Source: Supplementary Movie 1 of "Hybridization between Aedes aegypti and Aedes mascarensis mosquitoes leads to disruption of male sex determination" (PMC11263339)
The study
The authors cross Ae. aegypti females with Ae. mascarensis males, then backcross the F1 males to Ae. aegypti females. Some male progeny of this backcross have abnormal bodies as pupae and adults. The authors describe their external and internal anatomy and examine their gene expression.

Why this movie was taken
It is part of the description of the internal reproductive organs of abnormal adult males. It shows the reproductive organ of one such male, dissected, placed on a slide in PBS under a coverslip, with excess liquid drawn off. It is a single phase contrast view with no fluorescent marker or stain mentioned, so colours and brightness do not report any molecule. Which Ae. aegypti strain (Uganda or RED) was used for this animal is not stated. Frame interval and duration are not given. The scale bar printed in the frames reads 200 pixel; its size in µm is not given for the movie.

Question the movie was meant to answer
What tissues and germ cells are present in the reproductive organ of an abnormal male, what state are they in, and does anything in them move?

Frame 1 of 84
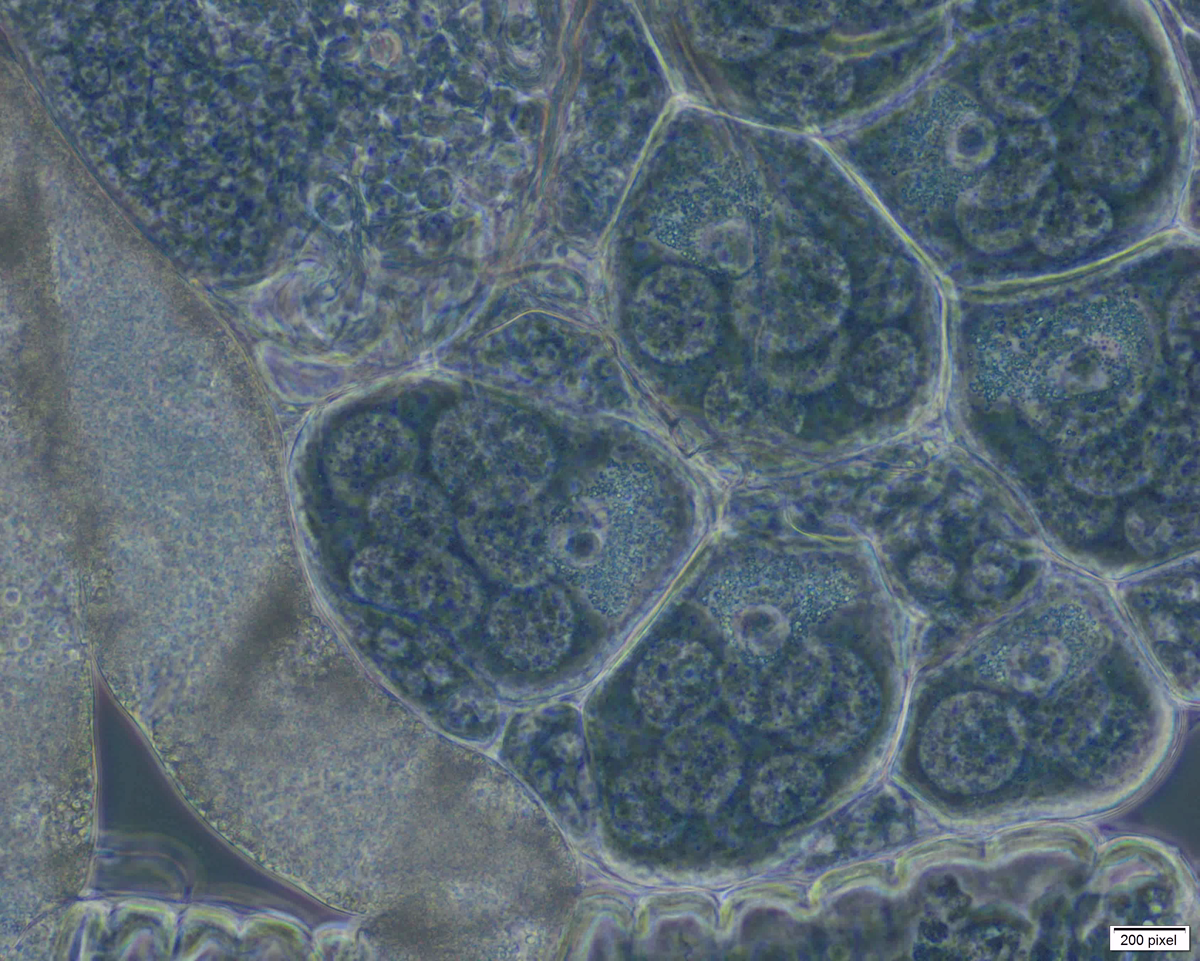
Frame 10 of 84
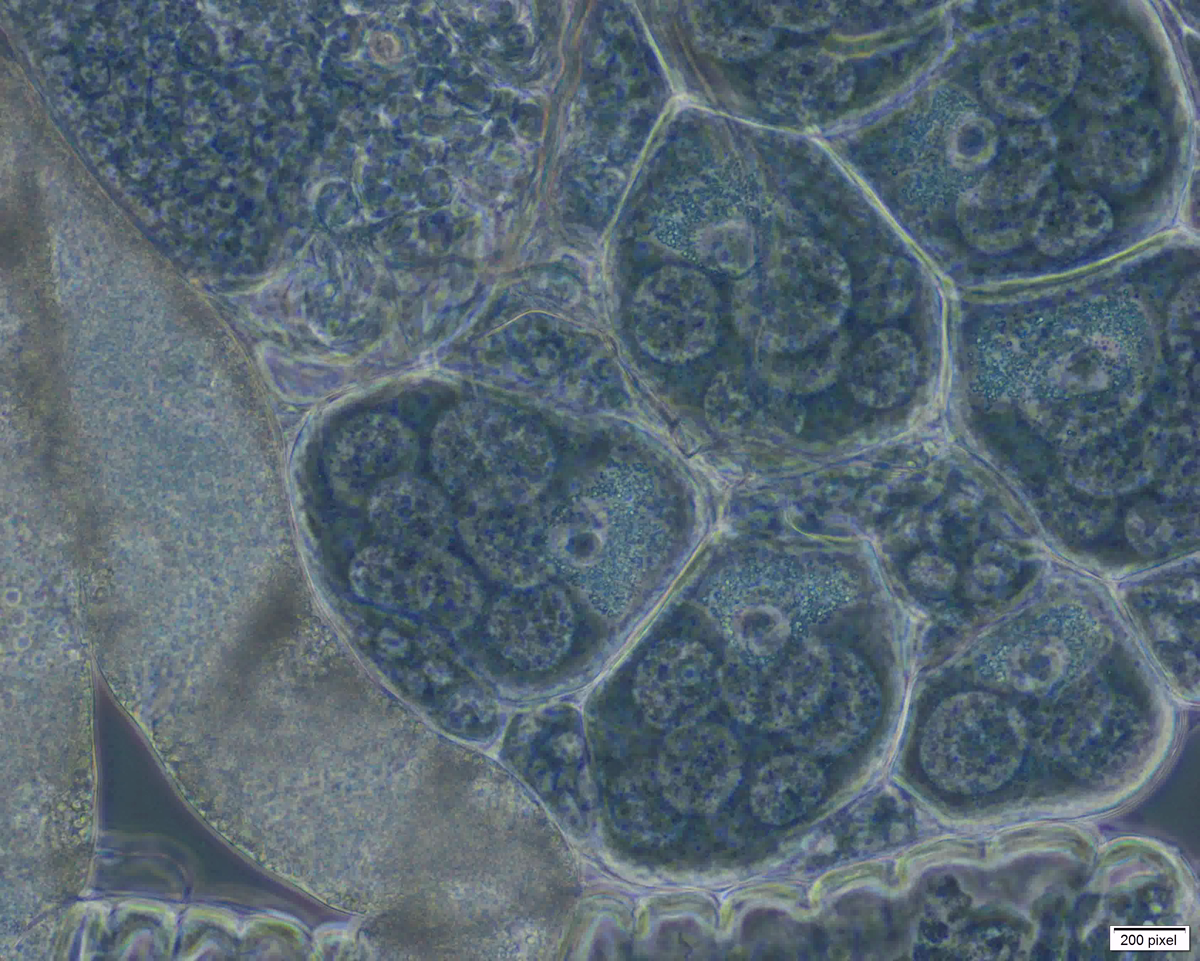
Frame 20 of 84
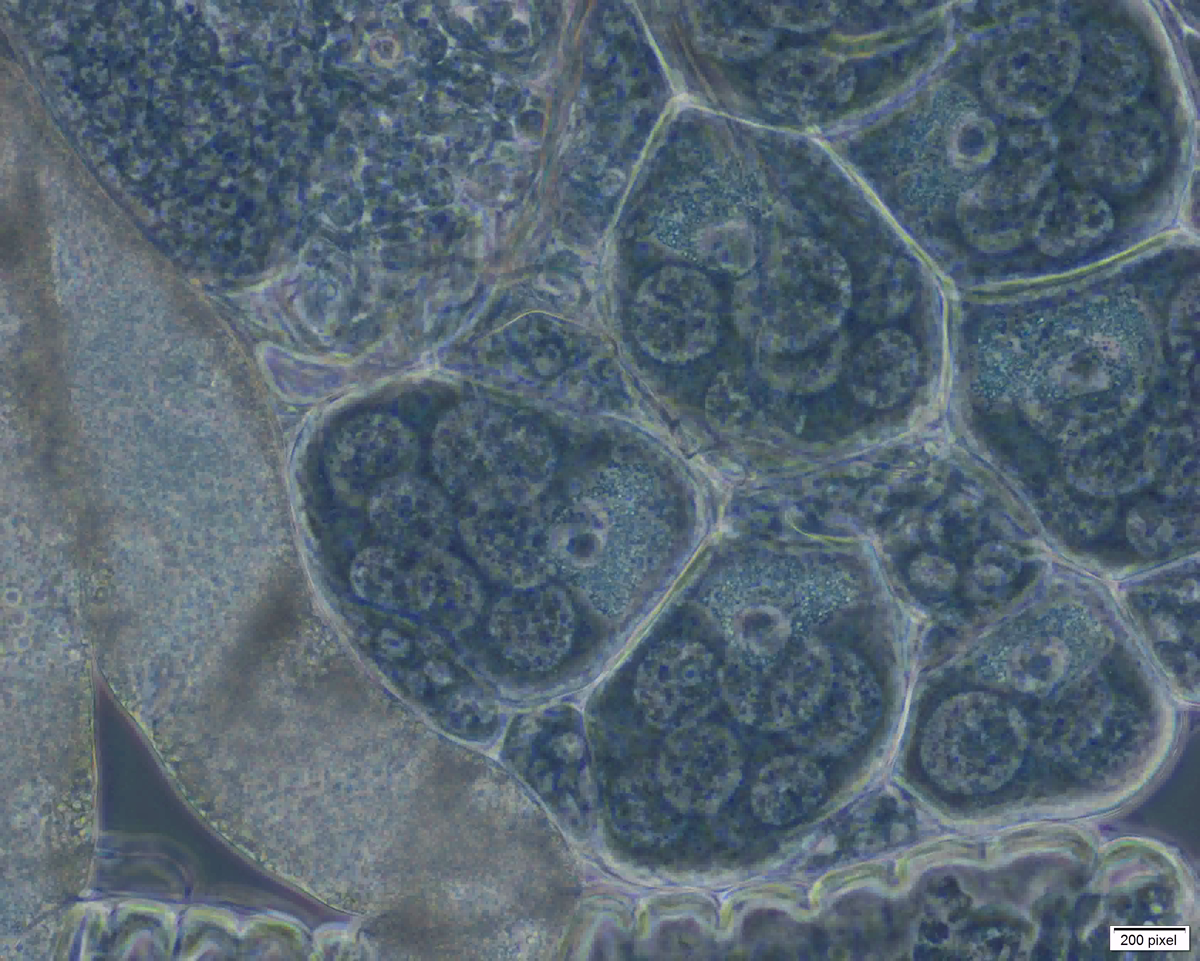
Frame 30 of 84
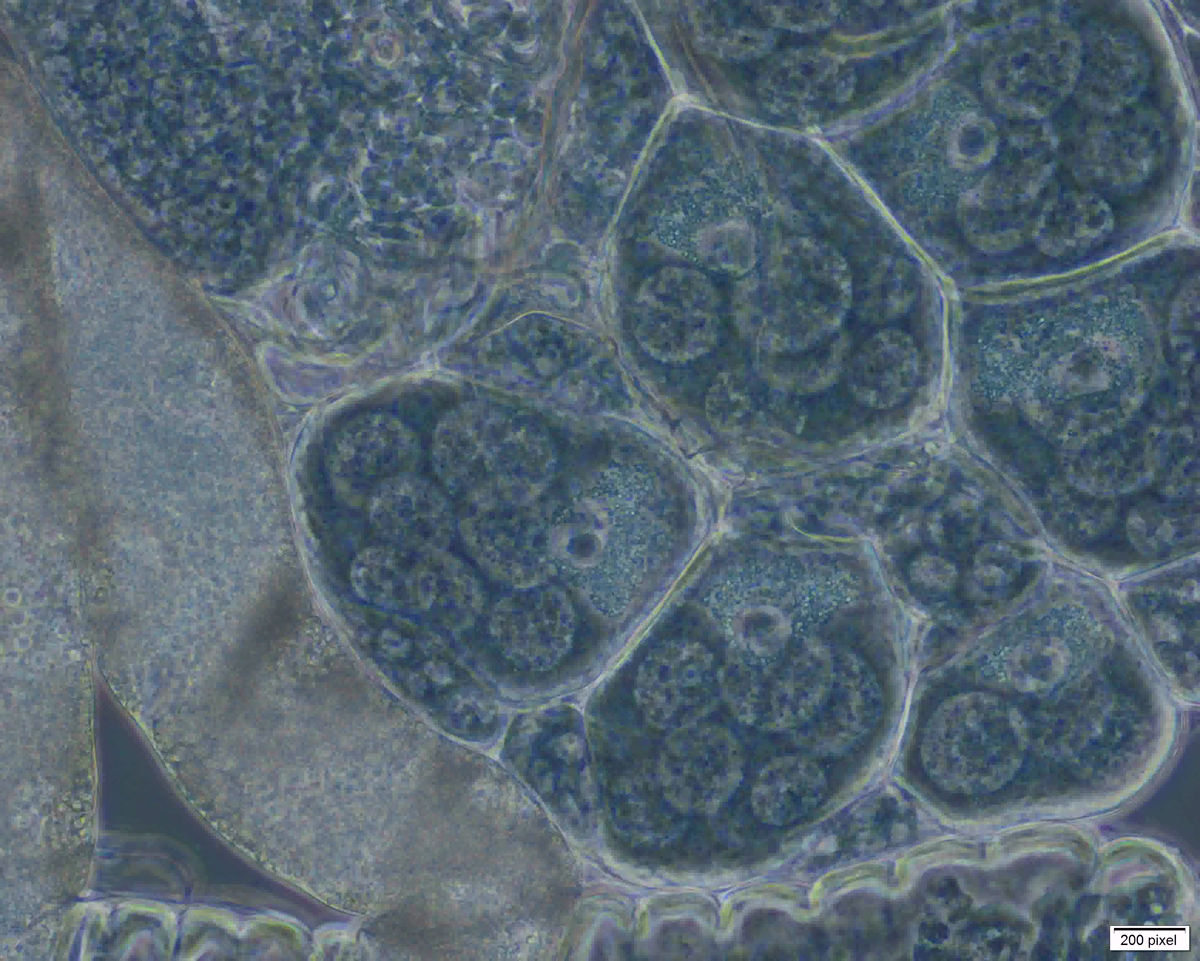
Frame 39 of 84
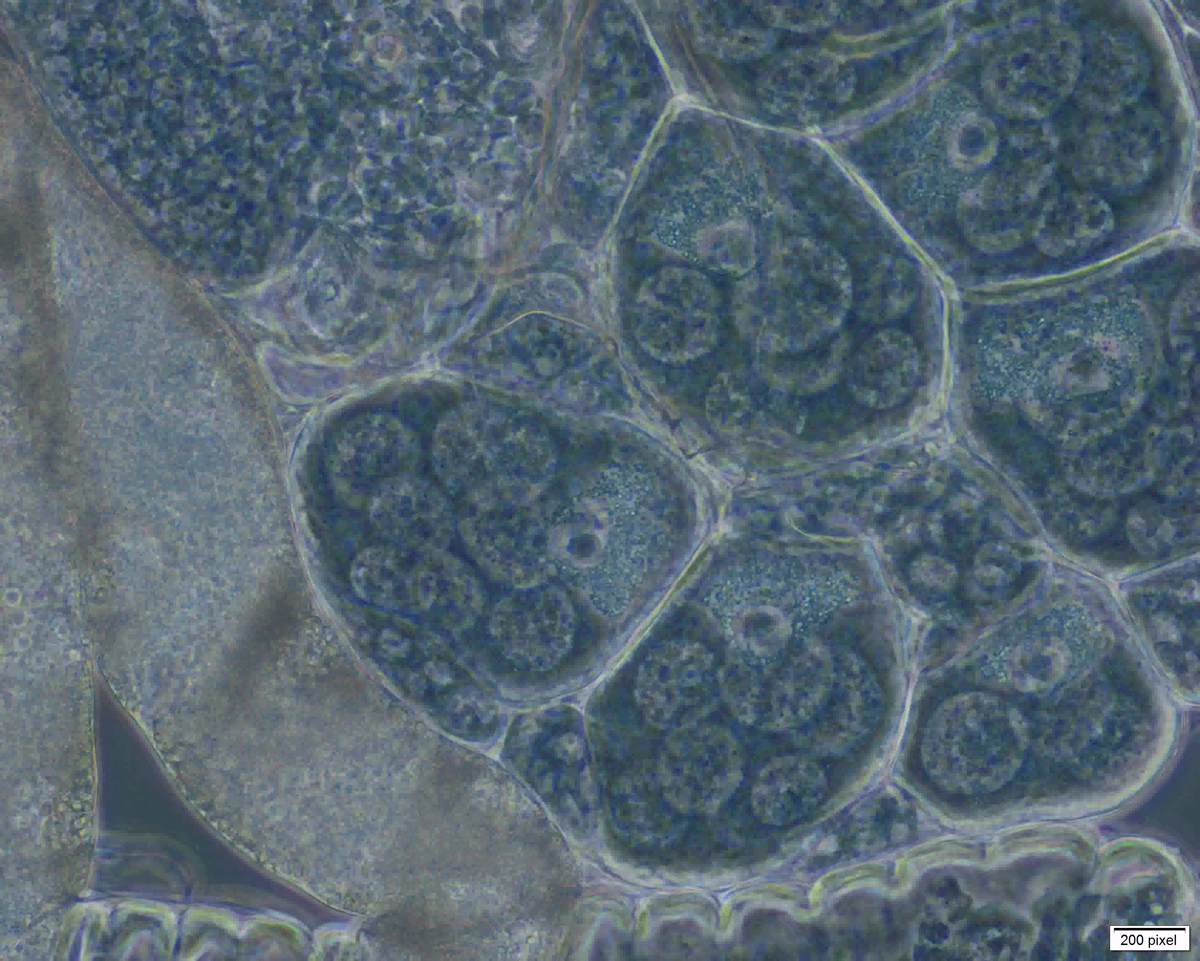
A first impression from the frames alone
A bright oval body repeatedly appears inside a separate moving compartment outside the testis-like lobe. Frames: the loop keeps its place, but its inside alternates between a mottled arch and a compact bright oval, which is clearest around frames 20-29, again at 57-59, and as a bar or crescent near 79. The thin line beneath it stays still. Inference: the same contents probably turn or shift back and forth in a closed space, such as a ring of tails seen flat and then edge-on, or a duct squeezing a droplet. If these are sperm, some lie among the ovarian follicles, in a duct, calyx or storage-like sac, which the tissue map does not explain. The recurrence could be rhythmic, but uneven, compressed frames do not allow a period.

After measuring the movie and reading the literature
Second moving pocket beside follicles in intersex gonad
In the one filmed mixed ovary-testis of a hybrid male mosquito, a tiny pocket between egg follicles keeps changing about as much as the nearby sperm mass, but no single bright body can be shown to come back, and what moves inside it is unknown.

First, what is missing. No other movie exists, nothing is stained, and the frame interval is unknown. Whether this pocket holds sperm, or is squeezed by muscle, cannot be decided here. Everything below concerns one pocket in one animal.

The movie shows the mixed gonad of an abnormal hybrid male: a testis-like lobe with moving sperm at upper left, a fibrous septum, and follicles on the right. The first reader saw a loop beside the follicles in which a bright oval kept returning.

The moving pocket is real. It changes more than all 88 static windows in 9 of 9 intervals, and its change lies within the range of 39 windows over the sperm-bearing area. Compression refreshes carry only 23% of it. In this plane the activity between it and the sperm masses falls almost to the static level (2.57 against 1.98), and a weak active strip leads up the septum. A separate compartment in depth is not shown.

The returning oval is not supported. The named episodes correlate 0.10-0.28; the best distant match, 0.51, is equalled by 36% of sperm-area windows, while an injected replay gives 0.75-1.0. Bright patches change place and outline, and near-duplicate frames stretch the episodes.

Two causes stay open. For sperm (about 55%): sustained, irregular change like the sperm mass, with the line below and the arch's left arm under 0.5 px in 17 of 17 steps. Against: no tail or nucleus is resolved. For contraction (about 35%): a dome edge above the arch moves about 25 px, the lower right wall steps over 0.5 px in 5 of 17 (up to 1.43 px), and tissue above the dome in 2 of 17, while a far follicle never does. Isolated Drosophila ovarioles contract irregularly. Dome and wall are not clearly coupled. Synchrony with the sperm masses exists but uneven frames would produce it.

The paper reports motile sperm with mature ovarioles in this field and labels the left mass as the testis part. The pocket is visible there but unmentioned, including in the supplement descriptions. It cites earlier Aedes intersexes with sperm in the vas deferens, so sperm in a duct would be unsurprising. My searches of open papers found no report of sperm in a pocket among mosquito follicles.

What is left as new is a second, unlabelled moving spot on the ovarian side. It is a small addition until stained sections show what it holds.

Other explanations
1. Contraction of sheath or duct muscle, or a duct moving fluid: about 35%. FOR: dome edge rises and falls; right wall steps up to 1.43 px and tissue above the dome up to 0.63 px, against 0.16 px in a far follicle; isolated Drosophila ovarioles contract irregularly. AGAINST: line and left arm stay under 0.5 px in 17 of 17 steps; dome edge and wall displacement are not consistently coupled (rho -0.60 to 0.28 across right-wall windows and axes other than the wall top; wall top -0.57 and 0.42). The irregularity of the pattern does not exclude it, since such contractions can be irregular.
2. One fixed body turning or shuttling: about 5%. AGAINST: no pattern return although the test detects an injected one. A body that changes its look as it turns is not excluded.
3. Passive push from the sperm mass or fluid flow: about 5%. AGAINST: arch's left arm, between them, is still.
4. Codec, drift or focus: under 1%. AGAINST: 0 of 88 static windows reach the loop's change in any of 9 intervals.

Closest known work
Nearest, opened: PMC11263339, same animal, motile sperm beside mature ovarioles. What is left as new is only that a second, unlabelled moving pocket lies on the ovarian side of the septum. It cites earlier Aedes hybrid intersexes with sperm in the vas deferens (its ref. 30, not opened).
PMC1526757 (opened): irregular myogenic contractions of Drosophila ovarioles and sheaths; same kind of motion as rival 1, no sperm or intersex.
PMC9872435 (opened): Ae. aegypti ovary with muscle sheath; no motion in passages read.
PMC9307153 (opened): Nix-driven intersex Ae. aegypti; no mixed gonad in passages read.
PMC8041806 (opened): vertebrate infertile ovotestis.
PMC3966874 (not opened, abstract): ant sperm bundles.

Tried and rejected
Recurrence of the oval: no excess, positive control works. Codec artefact: rejected. My earlier claim that all walls are still: withdrawn, since wider right-wall windows step up to 1.43 px. Synchrony with the sperm masses: present but uninformative. Dome-wall coupling: mixed signs, inconclusive, about 18 sampled frames. Shift sensitivity: 2 px is well recovered (1.3-2.2 px per axis), 0.5-1 px under-recovered (0.2-1.1). The bright-patch measure depends on threshold. No period attempted: frame interval unknown, frames duplicated.

